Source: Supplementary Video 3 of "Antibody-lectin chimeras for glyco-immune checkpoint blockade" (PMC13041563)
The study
The authors build antibody-lectin chimeras (AbLecs), which join one arm of a tumour-targeting antibody to the sugar-binding domain of an immune lectin receptor, and test how human immune cells treat cancer cells in their presence.

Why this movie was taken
It is one of three matching films of primary human macrophages co-cultured with SK-BR-3 breast cancer cells (HER2-positive); the other two use Siglec-7-Fc or trastuzumab. Here the treatment is T7 AbLec (trastuzumab arm plus Siglec-7 domain; the assay used 25 nM). About 10,000 macrophages and 20,000 SK-BR-3 cells were plated per well. Grey is phase contrast and shows both cell types. Red is pHrodo red, a pH-sensitive dye loaded on the SK-BR-3 cells only, which fluoresces in acidic compartments such as phagosomes. Single panel, IncuCyte live imaging, 10x objective, 37 °C. The printed clock runs from 0 to 5 h; the methods give images at 1 h intervals. Field 1.75 × 1.29 mm; scale bar 400 µm.

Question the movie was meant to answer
Do macrophages take up the SK-BR-3 cells under this treatment, as judged by the red signal over time and where it is?

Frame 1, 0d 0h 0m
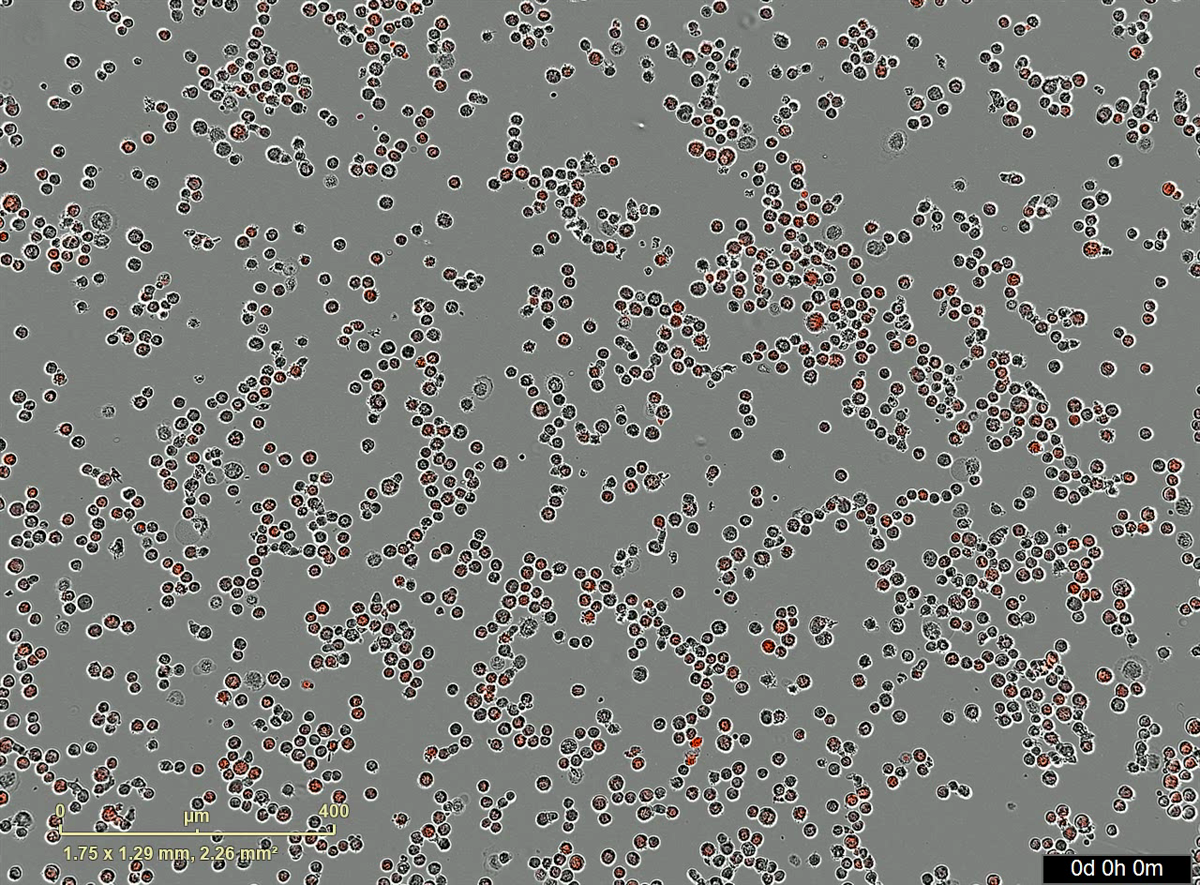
Human macrophages have been mixed with HER2-positive SK-BR-3 breast cancer cells, and the question is whether they will eat them. Macrophages engulf antibody-coated targets when their Fc receptors bind the antibody tails and drive actin to wrap membrane around the prey; the resulting phagosome then acidifies as it fuses with endosomes and lysosomes. Tumour cells can restrain this with surface sialic acids, which engage inhibitory Siglec receptors on the macrophage. T7 AbLec is designed to bind HER2 through its trastuzumab arm and cover nearby sialylated ligands with its Siglec-7 domain, while its Fc invites attack. Because only the cancer cells carry pHrodo, strong signal inside a macrophage would report swallowed, acidified tumour material.

At time zero the cells look freshly settled: most are round, single or in loose chains and clusters, and few have spread. A few paler, flatter, granular cells, some wider than the round ones and edged by a thin skirt, lack clear pHrodo and are probably macrophages starting to attach; many other macrophages must still be round, since they made up a third of the cells plated. About half of the round cells show weak, patchy pHrodo, most likely baseline dye fluorescence, perhaps including the SK-BR-3 cells' own acidic organelles. The few stronger spots, some smaller than a whole cell, could be heavily labelled cells, dying cells or debris, or very early uptake. Phagocytosis should therefore be judged by a rise above this baseline and concentration within macrophages.

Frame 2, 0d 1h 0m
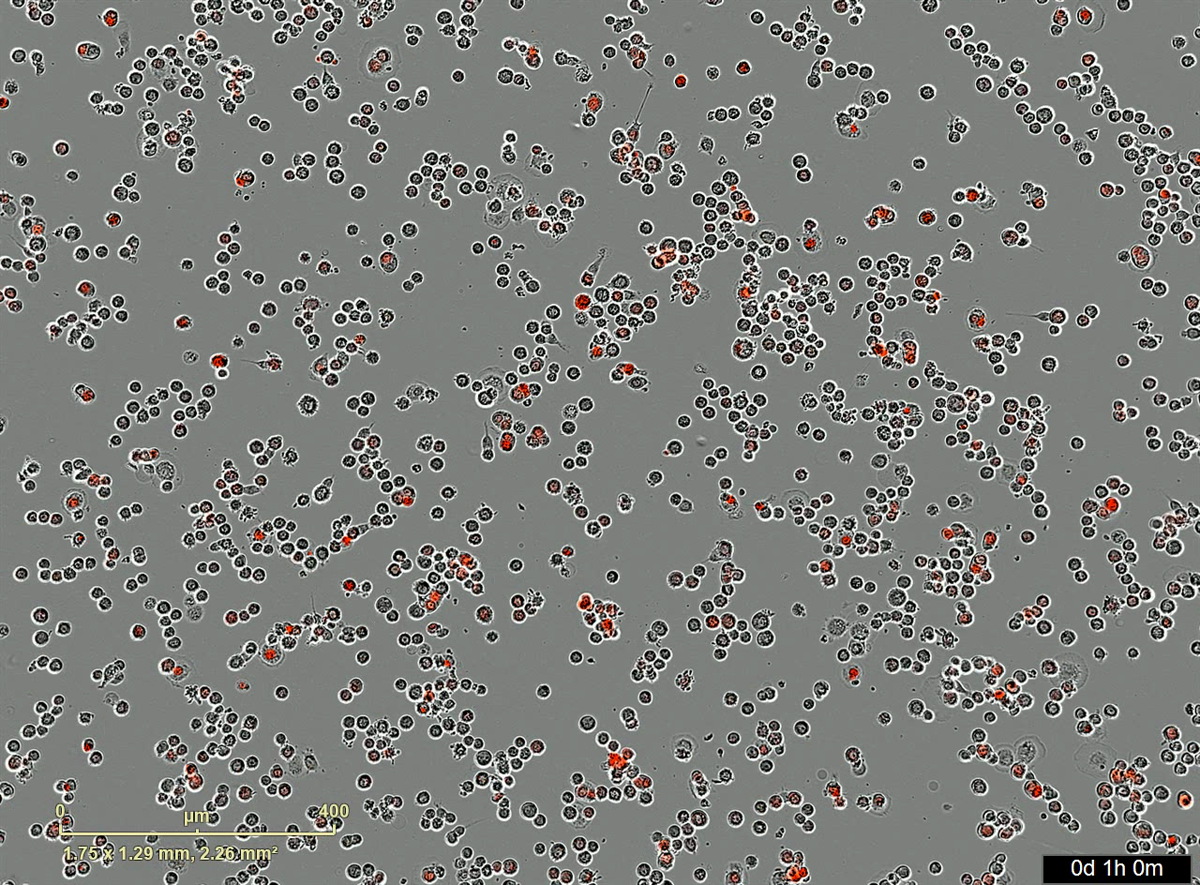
Within the first hour, macrophages appear to have begun engulfing SK-BR-3 cells and acidifying what they swallowed. Scattered, intense, compact pHrodo bodies have appeared, while the weak patches that marked about half of the round cells now mark only about a quarter. Several bright bodies sit inside larger cells ringed by a thin, flat skirt of membrane, as expected for tumour material in the phagosome of a spreading macrophage. Others lie in clusters where the owner is unclear, and a few could be dying cancer cells.

Some cells have also flattened or grown long, tapering tails; these are probably macrophages attaching and crawling, which would help them reach prey. Fc receptor engagement by HER2-bound AbLec probably drives the uptake, but this film alone cannot separate that from Siglec blockade. The dimming of the other cells is not itself a sign of feeding: it happens equally in the matching Siglec-7-Fc film, where hardly any intense bodies form, so warming or medium pH settling is more likely. The intense bodies are the evidence for uptake. Cells have shifted too much in an hour to trace individual meals, and most round cells still look uneaten, though some of those are unspread macrophages.

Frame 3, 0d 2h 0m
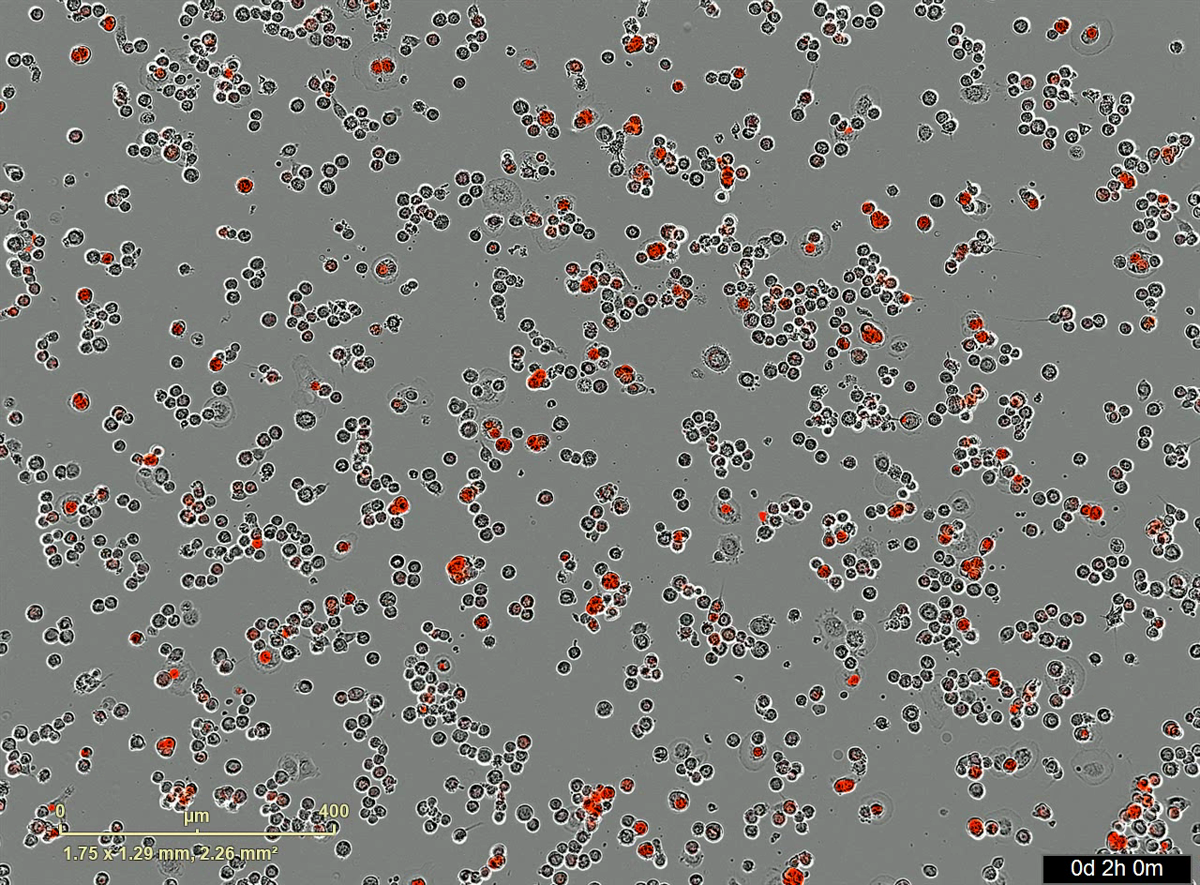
Macrophages are moving from first engulfment to filling and acidifying phagosomes, and this is the steepest hour of loading so far: the summed pHrodo signal of bright bodies more than doubles. Bright bodies are about 40% more numerous (roughly 85 to 117), larger and brighter, and some are lobed or packed several to one swollen cell. In one place where a tight cluster of mostly dim round cells sat an hour ago, there is now a single swollen cell whose bright mass is about 40 by 33 µm, packed with rounded bodies. It may have eaten several cluster members while the others dispersed, although an hourly gap leaves this a guess. Such cells suggest that some macrophages have taken more than one target, or that a meal is breaking into pieces. The brightening probably combines new uptake with further acidification, as proton pumps and lysosome fusion lower the pH around earlier meals; hourly images cannot separate the two.

More macrophages have spread thin, broad skirts. One holds a compact bright body in both frames and has kept a dim round cell against it without that cell brightening, and another skirt lies against a cluster of dim round cells; such contact could precede uptake but does not ensure it. Some well-spread macrophages remain dark, so feeding is uneven. Most round cells are still dim, which argues against general acidification of the cancer cells. A few isolated bright round cells have no visible host and could be dying targets or rounded, fed macrophages.

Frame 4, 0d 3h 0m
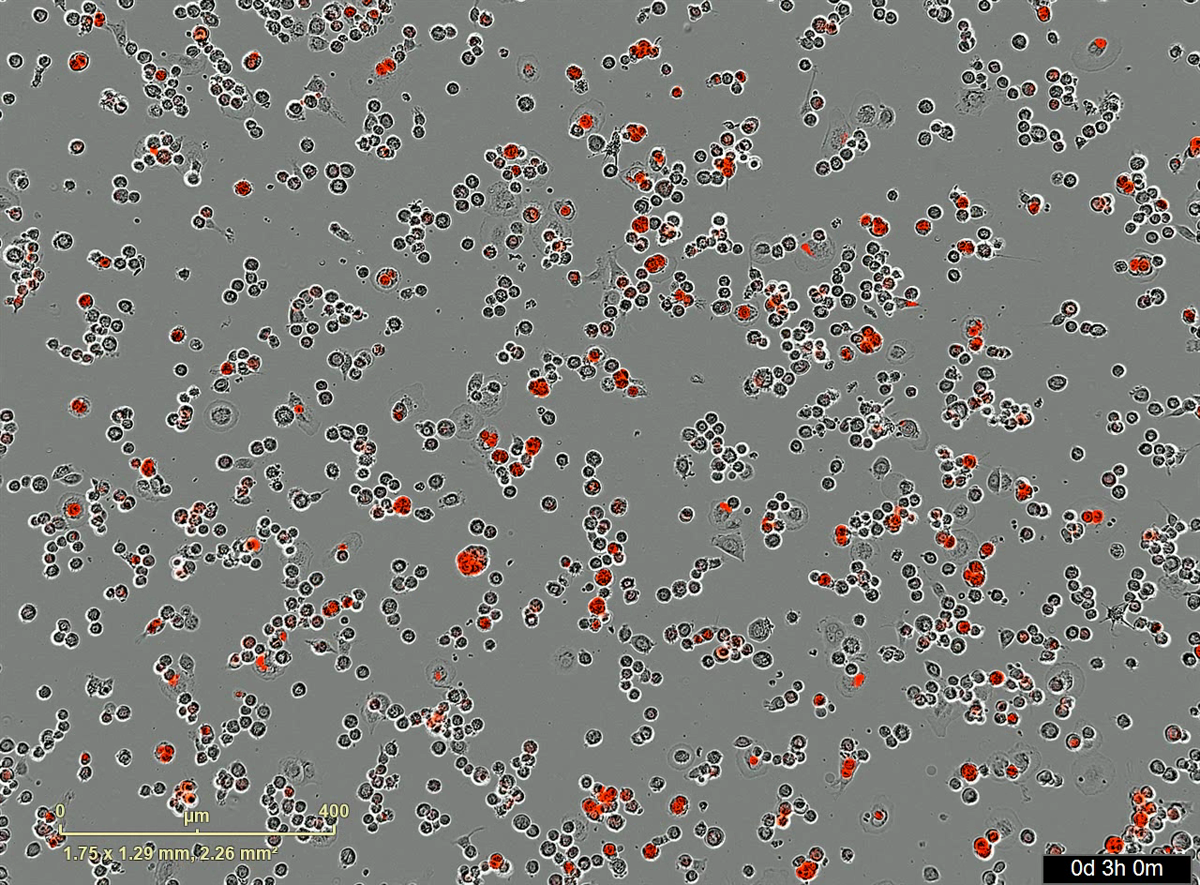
Phagocytosis is still adding load, but more slowly: the summed pHrodo signal of bright bodies grows by about a quarter, after more than doubling in the previous hour, while their number barely changes. Individual hosts are therefore gaining signal through larger meals, further acidification or both. One swollen cell that held a single large bright mass now appears packed with several bright lobes, another has become rounder and more completely filled, and the largest loaded cell has grown to about 45 µm across. One oval loaded cell appears to have stretched out a tail while holding two separate round bright bodies, each about the size of a small cell. This is some of the clearest evidence that whole targets sit inside a crawling macrophage.

Packaging is changing as well. In two thinly spread macrophages, the bright body goes from a compact lump near the cell centre to a wedge or irregular patch off to one side. This is probably a phagosome being digested, shrinking and fusing with lysosomes, as the macrophage flattens around it.

Contact alone does not guarantee uptake: dim round cells still touch those two flattened macrophages, and the skirt noted earlier beside a dim cluster remains there with most neighbours uneaten. More macrophages have spread or turned angular, some still without signal, so adhesion and feeding seem separable.

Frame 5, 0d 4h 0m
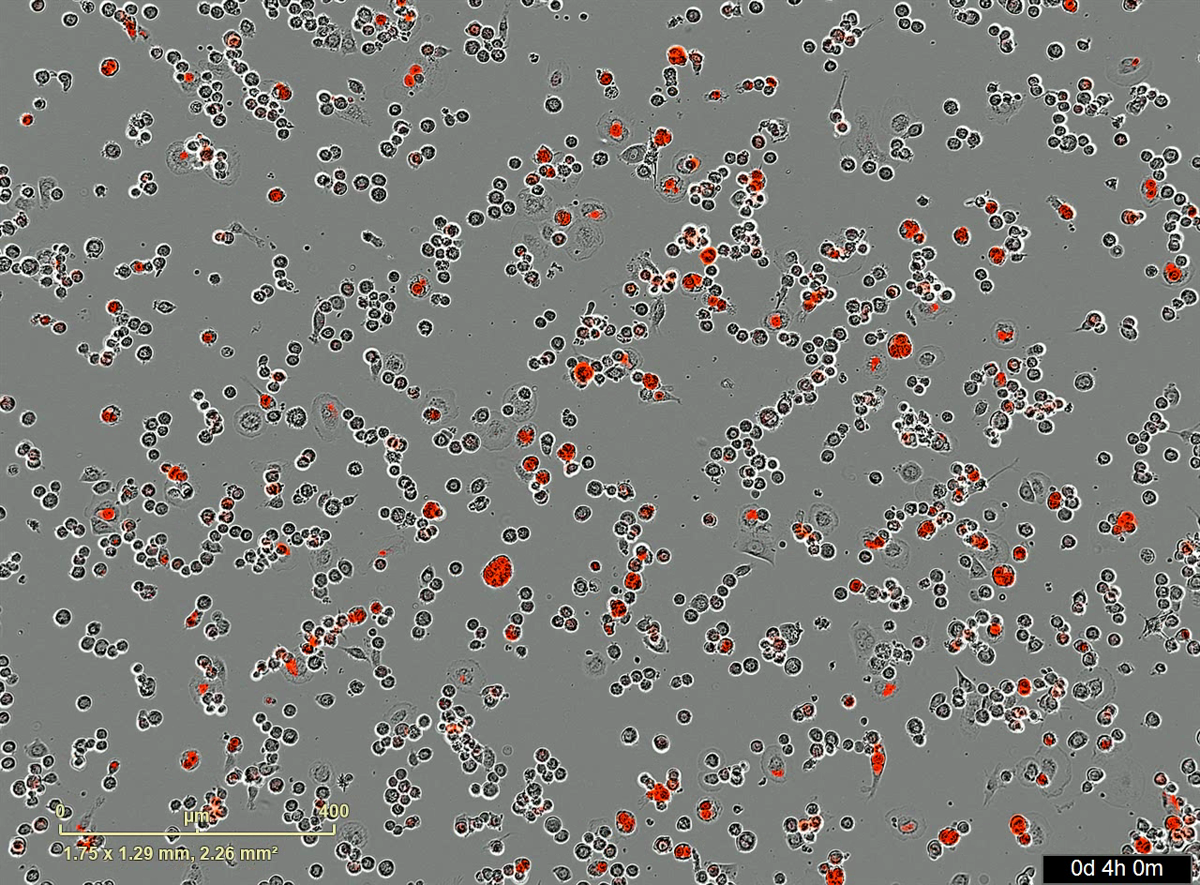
The macrophages are mostly processing and carrying earlier meals, with only modest further loading: summed pHrodo rises by only about 6%, and most round cells remain dim. The clearest change is fed macrophages flattening. One compact, bright round cell with no visible skirt an hour ago is now thinly spread around an irregular bright patch. This supports the earlier suggestion that some isolated bright cells are rounded, fed macrophages rather than dying targets. Another host has spread from a tight ring into a broad skirt, its cargo now an off-centre wedge, probably a phagosome deforming as its contents are digested and the cell's cytoskeleton reorganises.

The largest loaded cell has become more oval and evenly filled, gaining signal, and another multilobed one rounder, consistent with cargo packing or phagosome fusion, though extra uptake is possible. The loaded cell that had put out a tail by 3 h has narrowed into a spindle, suggesting that feeding does not prevent crawling. The first wedge-bearing macrophage now has about five round cells, mostly dim, gathered over its skirt, as if binding more targets than it has swallowed. The dim cell beside the other flattened, fed macrophage is still uneaten, so capture remains selective or slow.

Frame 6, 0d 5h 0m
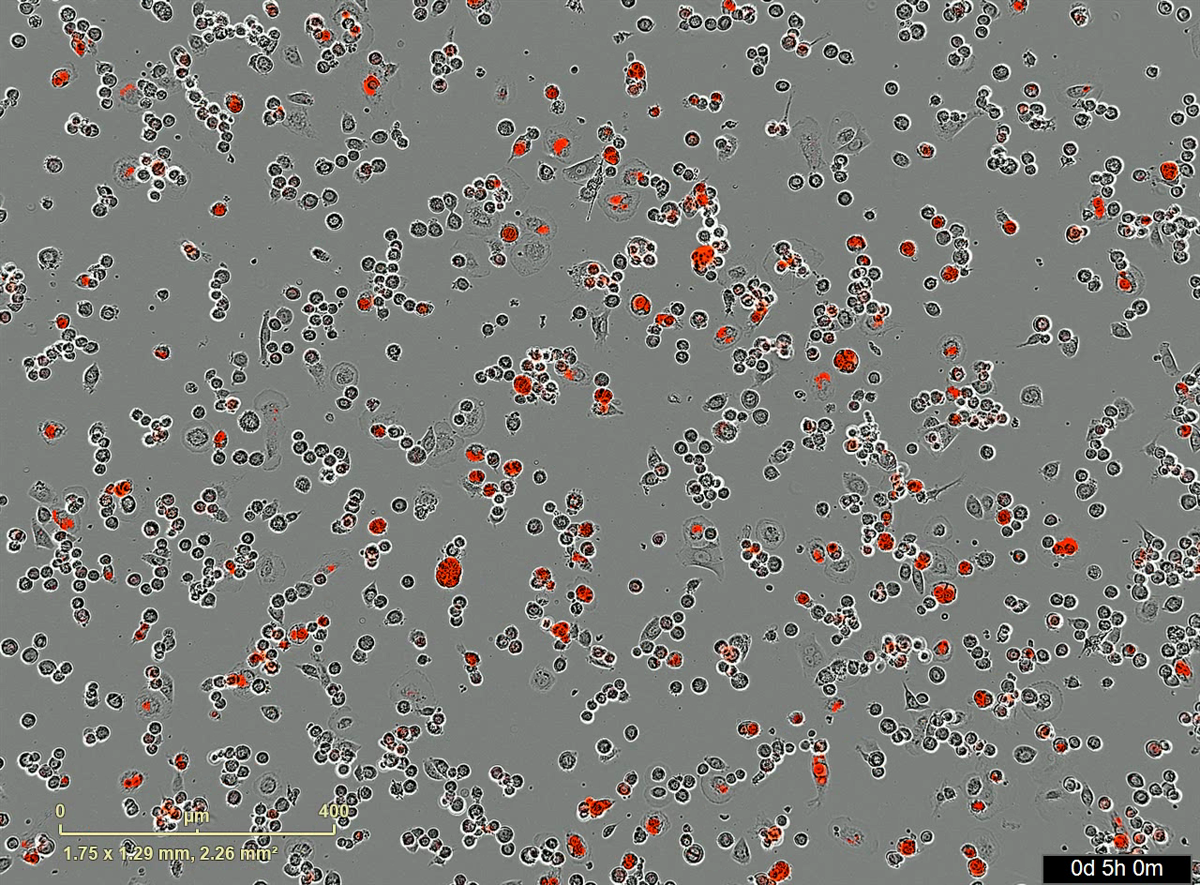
By five hours, fed macrophages are mainly breaking up and redistributing their meals, while a few may keep gathering targets; summed pHrodo in bright bodies rises only about 2%. In one thinly spread macrophage, a single compact pHrodo body has become separate patches; in another, the cargo now curves in a crescent, probably pushed around the nucleus. This fits phagosomes fragmenting and fusing with lysosomes.

The best candidate for further uptake is a compact, bright cell that seems to have moved into a nearby chain of dim cells, now larger and lobed with dim cells pressed against it; its bright area has nearly doubled. Hourly sampling leaves its identity uncertain, and merging with a neighbour is possible. The largest loaded cell stays large but gains nothing more.

The macrophage covered by round cells an hour ago still carries them, mostly dim, and the dim cell touching one flattened, fed macrophage remains uneaten; the spread cell beside that macrophage is still dark. Overall, the film supports uneven uptake concentrated in the first three hours and retained afterwards, with most round cells still dim. In the matching single-field films, bright bodies at this time are about 50 with trastuzumab and 14 with Siglec-7-Fc, against roughly 130 here.

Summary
Macrophages engulf antibody-coated cells when Fc receptors bind the antibody tails and actin wraps membrane around the target. Sialic acids on the tumour cell can restrain this through Siglec receptors. T7 AbLec is designed to supply the Fc signal and mask Siglec-7 ligands, but the film shows neither step directly. At 0 h most cells were round, and about half had weak, patchy pHrodo signal. By 1 h intense, compact bodies had appeared, some inside skirted cells that are probably macrophages, consistent with tumour material in acidifying phagosomes; the general dimming of other cells also occurs in the control films. Summed signal in bright bodies more than doubled from 1 to 2 h, rose about a quarter more by 3 h, then nearly levelled off (about 6% and 2% per hour). From 3 to 5 h its packaging changed: some loaded cells flattened, and compact cargo became wedges, crescents or separate patches, probably through digestion and phagosome remodelling. Many dim round cells remained at 5 h, even on or beside fed macrophages.

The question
Yes, very probably: macrophages take up SK-BR-3 material, but unevenly. The best evidence is the appearance of intense, concentrated pHrodo at 1 h, its growth through 3 h, and its position inside thinly spread or tailed crawling cells, some holding round, cell-sized bodies. The matching films strengthen this. At 5 h the same count finds about 130 bright bodies here, 50 with trastuzumab and 14 with Siglec-7-Fc, and their summed signal is about 3.7 times that of trastuzumab. Baseline signal at 0 h was not higher here than with trastuzumab, so heavier labelling does not explain it. The few bright bodies with Siglec-7-Fc suggest that spontaneous death or background uptake accounts for only a small share. These are single fields, assumed to share one display scale, so the ranking is suggestive rather than a statistical test. Phase contrast without a macrophage marker cannot confirm every host, few captures can be followed hourly, and brightness mixes uptake with acidification.

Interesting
First, a few cells hold far more pHrodo than others; the largest appears by 2 h where a cluster of round cells had been, reaches about 45 µm across, and persists to 5 h, while some spread cells stay dark. This could reflect differing Fc receptor or Siglec levels, prey access or macrophage fusion; a giant, unfed granular cell already present at 0 h in the trastuzumab film shows that very large cells need not arise by feeding. Dark spread cells could also be SK-BR-3. The unevenness is clear, its cause unknown. Macrophage labelling, nuclear counts and sorting by pHrodo load would test it.

Second, some loaded cells flatten between 3 and 5 h as their cargo deforms. Digestion may free the cell to spread, but many cells also spread by 5 h in the Siglec-7-Fc film with little uptake, so adhesion simply taking time is the simpler reading. Imaging every few minutes, with bafilomycin or prey-free controls, would help.

Third, signal nearly plateaus after 3 h while dim cells remain in contact with fed macrophages. Macrophages can lose appetite: in earlier work an antibody-coated meal cut later Fc-receptor phagocytosis sharply, along with surface Fc receptors (PMC13111440). Poor opsonisation, or dye loss balancing new uptake, could look the same. Adding fresh, differently labelled targets at 3 h would test it.

Fourth, why AbLec exceeds trastuzumab is not shown. In other work, removing sialic acid from SK-BR-3 cells improved uptake, but blocking Siglec-7 or Siglec-9 with Fc-silent antibodies barely helped when tested with EGFR antibodies (PMC11628485). An AbLec with a Siglec-7 domain unable to bind sialic acid would separate ligand masking from extra Fc density on the target.

